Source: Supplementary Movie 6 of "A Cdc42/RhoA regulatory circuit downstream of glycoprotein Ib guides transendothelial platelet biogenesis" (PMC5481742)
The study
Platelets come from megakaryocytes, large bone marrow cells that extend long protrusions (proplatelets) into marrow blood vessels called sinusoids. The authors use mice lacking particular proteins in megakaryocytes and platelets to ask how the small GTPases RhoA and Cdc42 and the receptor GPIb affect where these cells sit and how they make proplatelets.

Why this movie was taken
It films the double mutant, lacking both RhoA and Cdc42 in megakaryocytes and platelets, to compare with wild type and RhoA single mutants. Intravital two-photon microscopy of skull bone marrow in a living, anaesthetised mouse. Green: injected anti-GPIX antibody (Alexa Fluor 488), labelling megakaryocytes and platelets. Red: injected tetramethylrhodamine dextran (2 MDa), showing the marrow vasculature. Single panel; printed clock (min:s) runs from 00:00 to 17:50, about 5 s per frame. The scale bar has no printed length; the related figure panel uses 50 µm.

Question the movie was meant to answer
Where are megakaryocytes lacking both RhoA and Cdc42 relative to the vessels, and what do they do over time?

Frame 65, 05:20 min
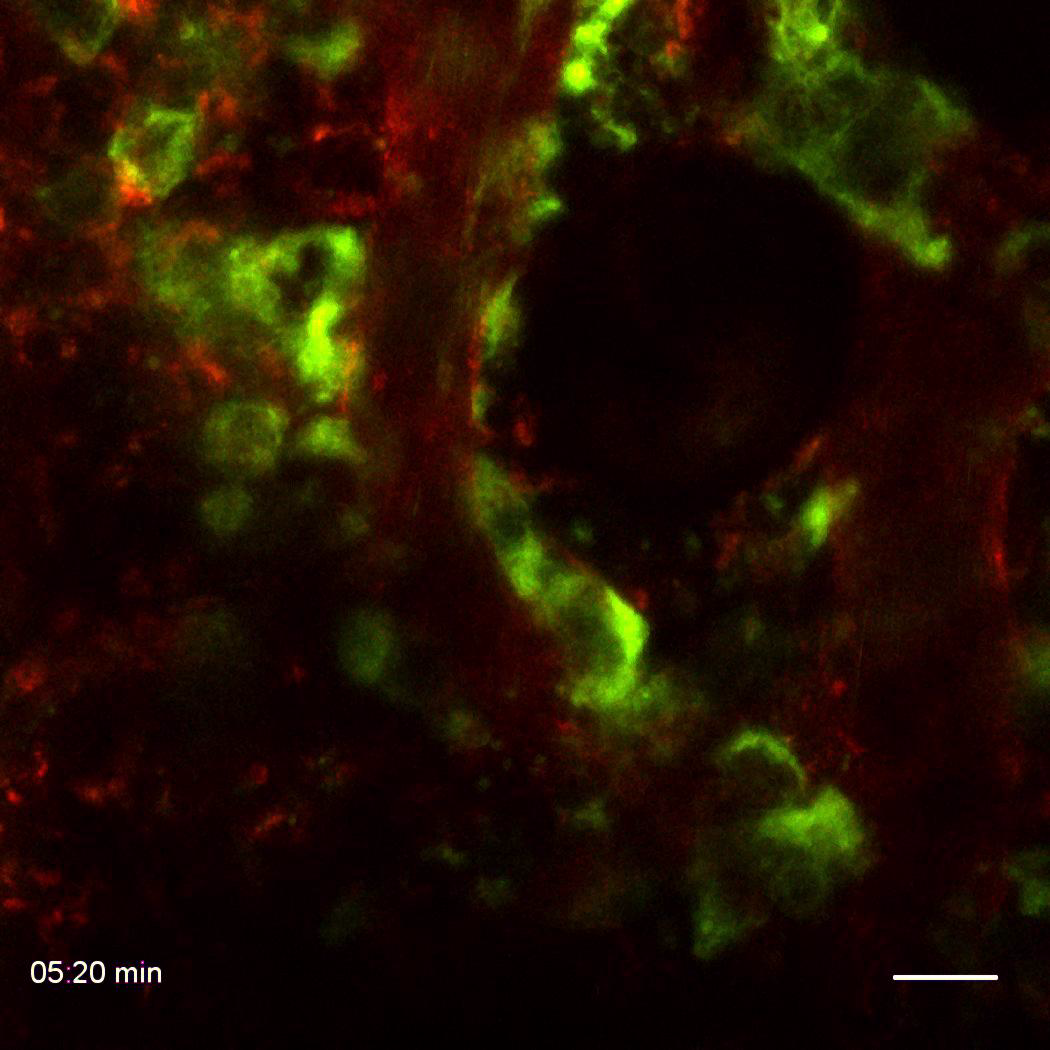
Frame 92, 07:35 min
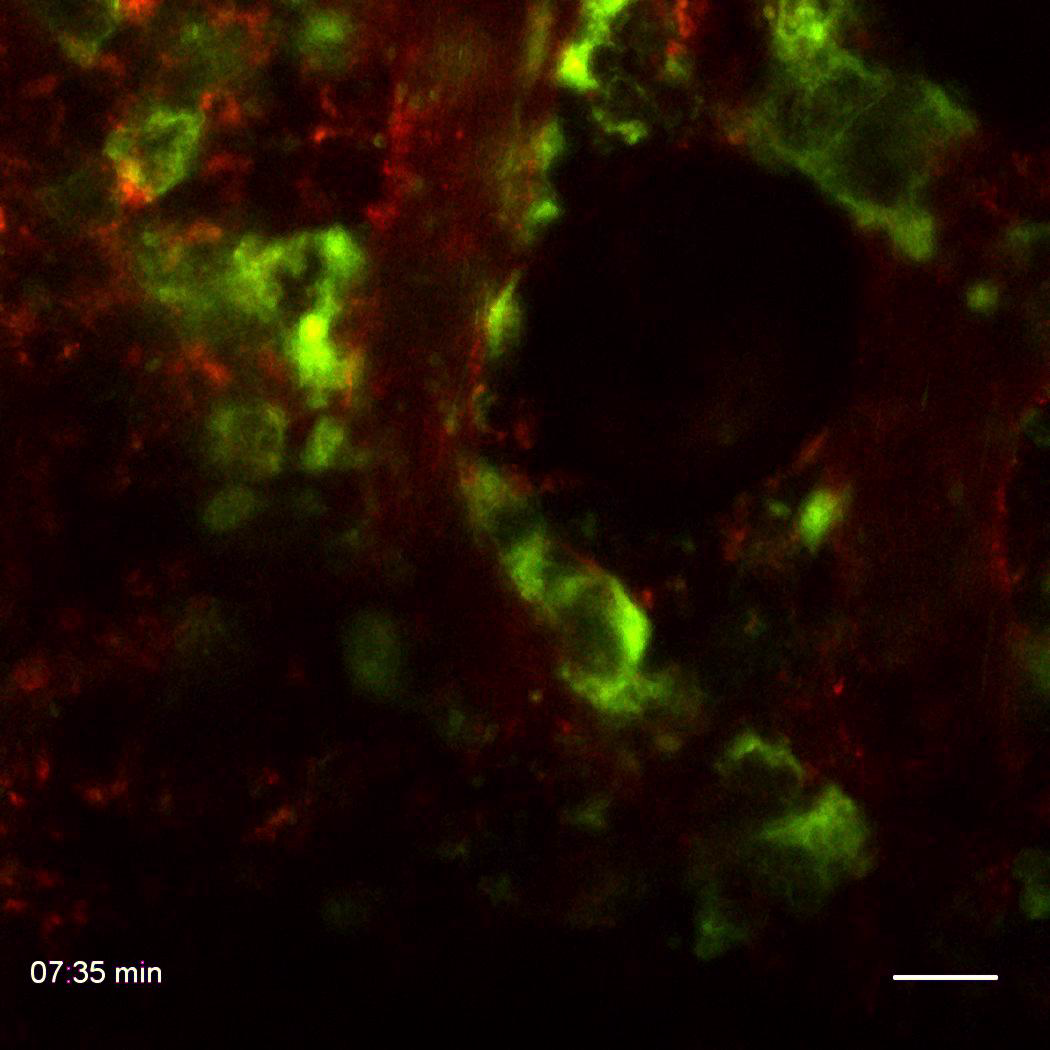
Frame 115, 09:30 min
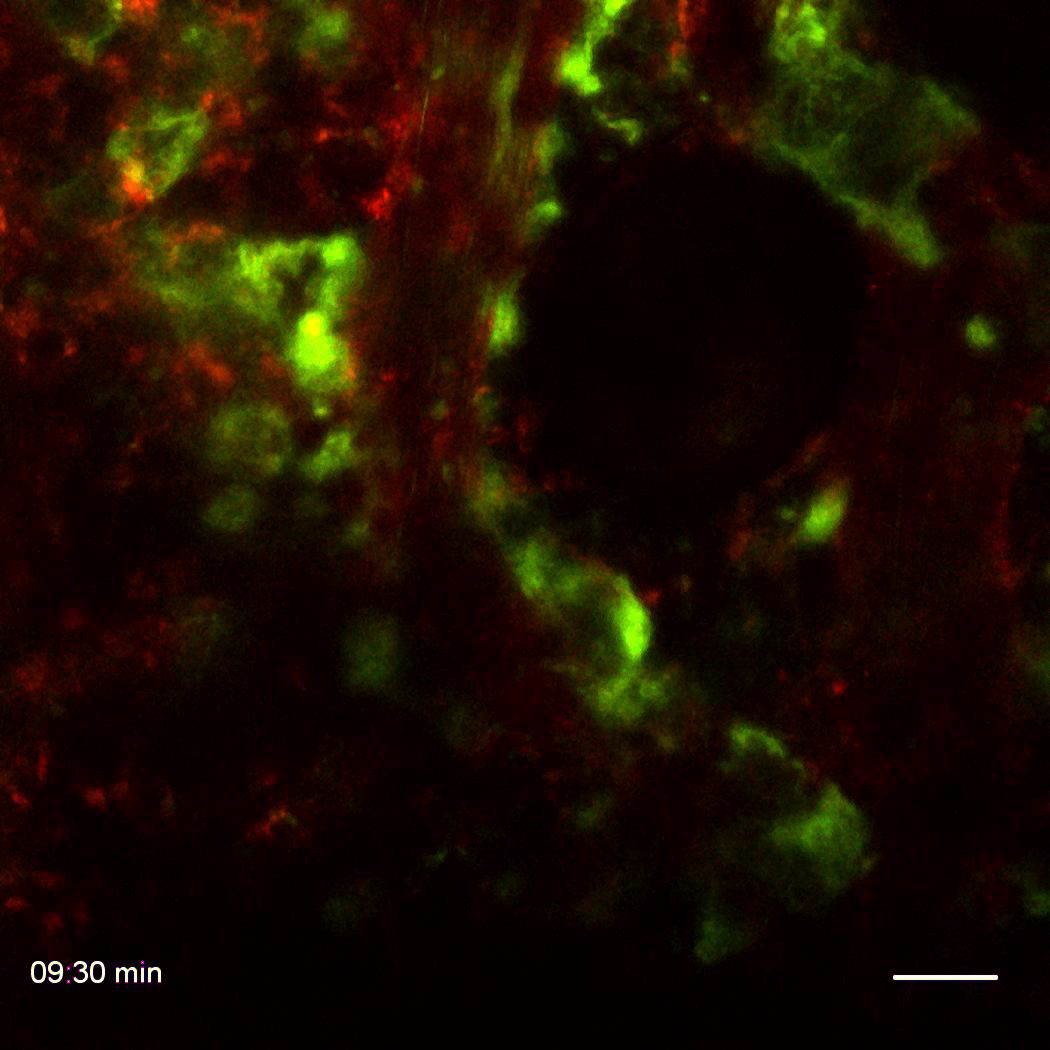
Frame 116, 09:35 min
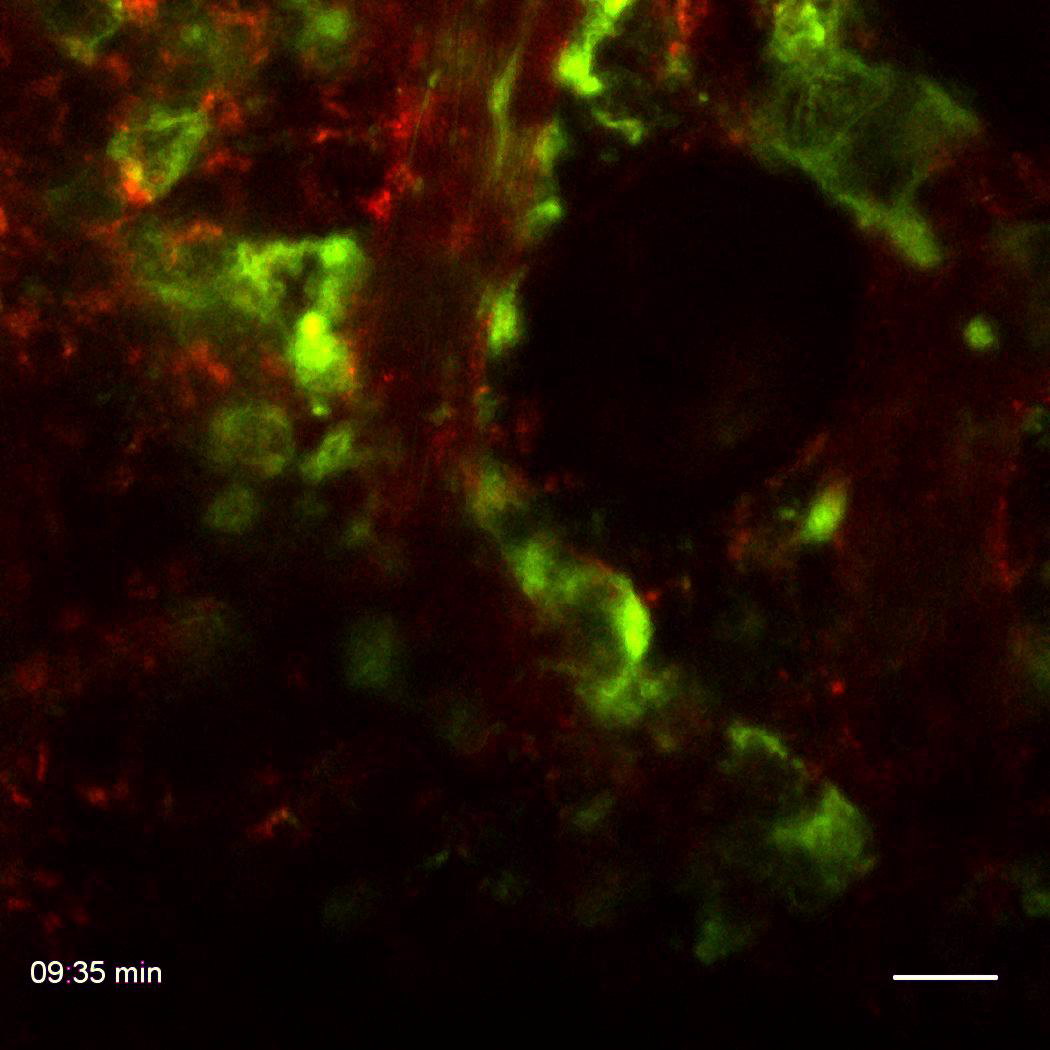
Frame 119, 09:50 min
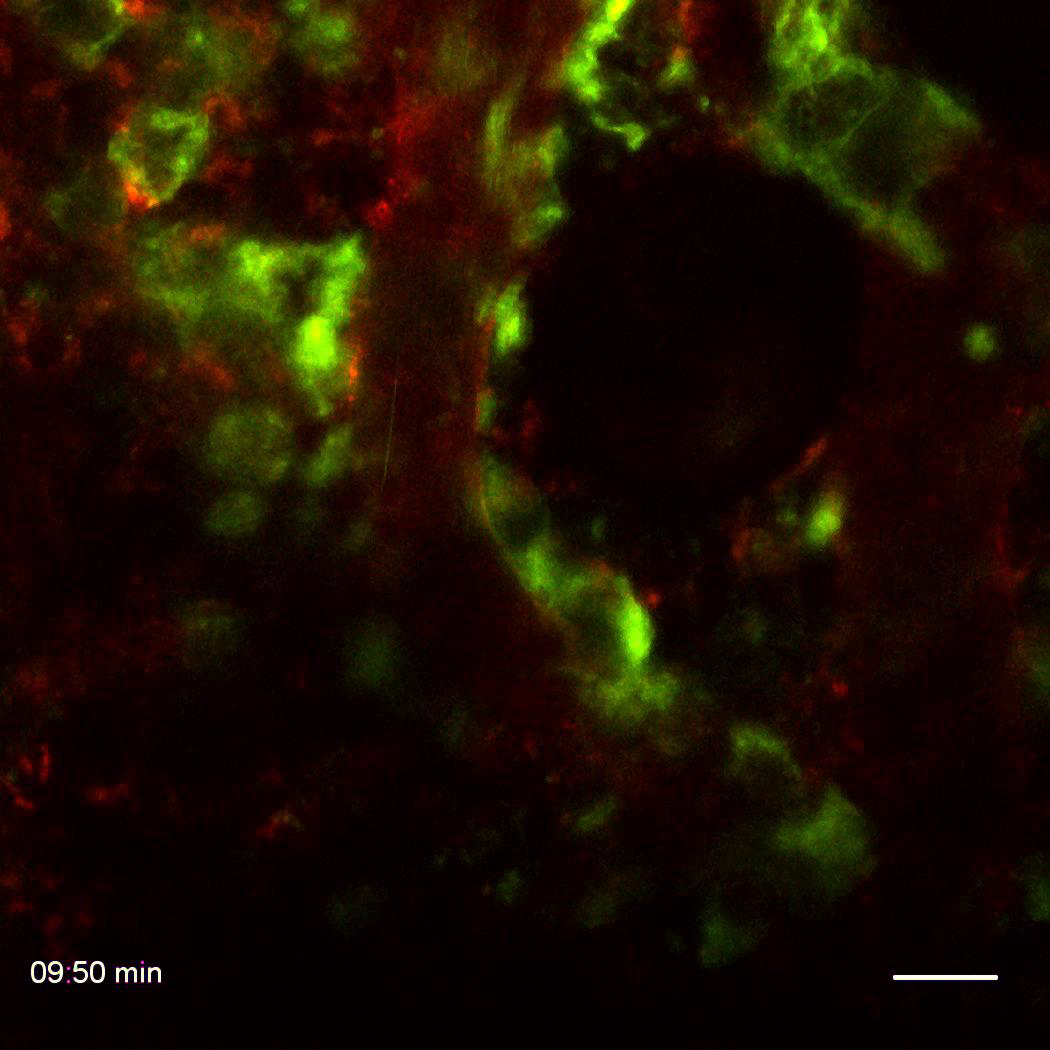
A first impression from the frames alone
A tethered proplatelet-like strand stretches, buckles and straightens before its thick end vanishes. Seen: a GPIX-positive body enters from upstream at about 05:15 and stays for minutes while passing-cell streaks change. It lengthens at about 10:30-11:10, bends sharply at 12:10-12:20, realigns by 12:40, and its thick end is gone at 12:50. At 12:10-12:20 its upstream part looks forked or doubled. Established: wild-type proplatelets extend into sinusoids and flow helps release their ends. Inference: buckling means that tension briefly fell, through a drop in local flow, payout of the thread or partial detachment, and the loss of the end may be a release. If so, cells lacking both GTPases, or at least one of them, can still complete a late step of platelet release. The parent cell is not resolved, and the strand could be a platelet string.

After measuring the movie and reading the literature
A proplatelet-like strand buckles inside a vessel
In one event in one mouse lacking RhoA and Cdc42 in its platelet-making cells, a long strand crept down a marrow vessel for minutes, bent sharply while its front tip stayed put, then straightened, and whether its bright end broke off or swung to the wall is not settled.

First, what could not be tested. There is one event, in one plane, in the only double-mutant movie. Nothing here marks the parent cell, shows depth, or blocks adhesion, so cause and genotype dependence stay open.

Megakaryocytes push proplatelets into marrow sinusoids, where flow stretches them and helps release pieces. The RhoA/Cdc42 double mutant does this less.

The strand is real. A GPIX-positive spindle enters the central sinusoid around frame 64 and moves downstream as one kymograph track for about 7.5 minutes, at roughly 4-8 px per frame in its later part, while platelets pass as streaks. Something holds it back; a thread runs upstream from it to near the edge of the field.

The buckle is real (1 of 1 strand followed). At frames 143-149 the tip stays near (452-455, 371-380) while the segment behind bulges into the lumen; at frame 150 the tip moves off and the strand straightens. Tissue moved by no more than about 1 px, though y drift is weakly constrained. A caught tip with an advancing rear fits this best, at about even odds. Slower flow is not excluded: round, unstreaked platelets are more frequent at 141-154 and one count gave shorter streaks then, although streaks are present beside the sharpest bend and absent at 153-156, when the strand is straight.

The claimed ending needs correcting. The bright head leaves its place between frames 154 and 155. Signal at that position falls from 44.7k to 16.9k, then climbs to 41.5k by frame 162, as a dimmer, thread-linked body lies about 30 px to the side, by the wall. That favours a sideways swing. Against it, peak brightness does not recover and a second, following track may supply part of the late signal. I put the swing at 0.55 and complete or partial release at 0.35. The movie does not show that double-mutant cells complete release.

Such strands are ordinary: 2 of 5 other movies have one (wild-type Movie 1; RhoA-/- Movie 4). The buckle appears in 0 of 5 in the frames sampled. The paper already plots a reduced, non-zero double-mutant rate (Fig. 4g); Fig. 3 and the supplementary figure images were not opened. The nearest paper I opened describes protrusions that extend, retract and are anchored to the endothelium (PMC6211653). Eight searches returned no description of buckling around a stationary tip, in titles and abstract openings only.

Verdict: strand and buckle confirmed once; tip arrest the leading but untested cause; release unproven; no role of either GTPase can be read from it.

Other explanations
1. Fall in local flow causes the buckle (0.2). For: round spots 4.2, 3.5 and 4.2 per frame at 141-145, 146-149 and 150-154, against 2.0-2.5 before and 2.0 at 155-160. Against: streaks 1.5 per frame at 146-149, the highest of any interval, with 3 at frame 149 where the bend is sharpest; the strand is straight at 153-156, which have no streaks. An earlier streak count gave shorter mean lengths at 141-149 (about 23 px, against 33-39 before), which favours slower flow. Counts are sparse; not excluded.
2. Upstream payout or partial detachment adds slack (0.2). For: the segment behind the tip advances. Against: no recoil seen. Can act together with tip arrest.
3. Complete or partial release of the thick end at 154-155 (0.35, against 0.55 for the swing and 0.10 for other causes). For: abrupt loss of the bright head; the later body is about half as bright; a second track may explain part of the recovered signal. Against: a cone is already present at (449,384) in the very next frame and wall-side signal climbs from there.
4. Separate platelets on VWF or endothelium, or a rolling aggregate (0.12, against 0.85 for a proplatelet-like strand). For: beaded, several slow tracks along the same wall. Against: long, tapered, bends as one body.
5. Raster or drift artefact (<0.05): the bend develops over about 6 frames while static regions stay within about 1 px (y weakly constrained).
6. Focus change as sole cause at 155 (<0.1): sharpness of static tissue 0.0349 to 0.0354.

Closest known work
Nearest paper opened: PMC6211653 (by keyword). Same: intravital calvarium imaging of megakaryocyte extensions that protrude and retract in the sinusoid lumen, with anchorage to the luminal endothelium and scission not put down to shear alone. Differs: no double mutant, and no buckling around a stationary tip in the passages read.
PMC5481742 (source; passages, Fig. 4 and movies opened): similar tethered strand in wild-type Movie 1; reduced, not abolished, double-mutant rate; buckling not described.
Abstract openings only: PMC4761988 (anchoring plus shear elongates and ruptures megakaryocytes in vitro), PMC3667798 (VWF and terminal platelet production), PMC3720647 (RhoA knockout).
Left as new: one filmed buckle around a stationary leading tip, in one double-mutant mouse.

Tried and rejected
Splice and duplicate frames, drift and a global focus change for frames 143-156 (y drift weakly constrained). Complete flow stop during the buckle: streaks present, but slower flow is not rejected. Completed release as an established fact: not supported once signal was followed past frame 155, but not excluded. A buckle in other movies: 0 of 5 in sampled frames. The first streak count may include the strand itself; it was re-run on a mask intended to leave the strand out.

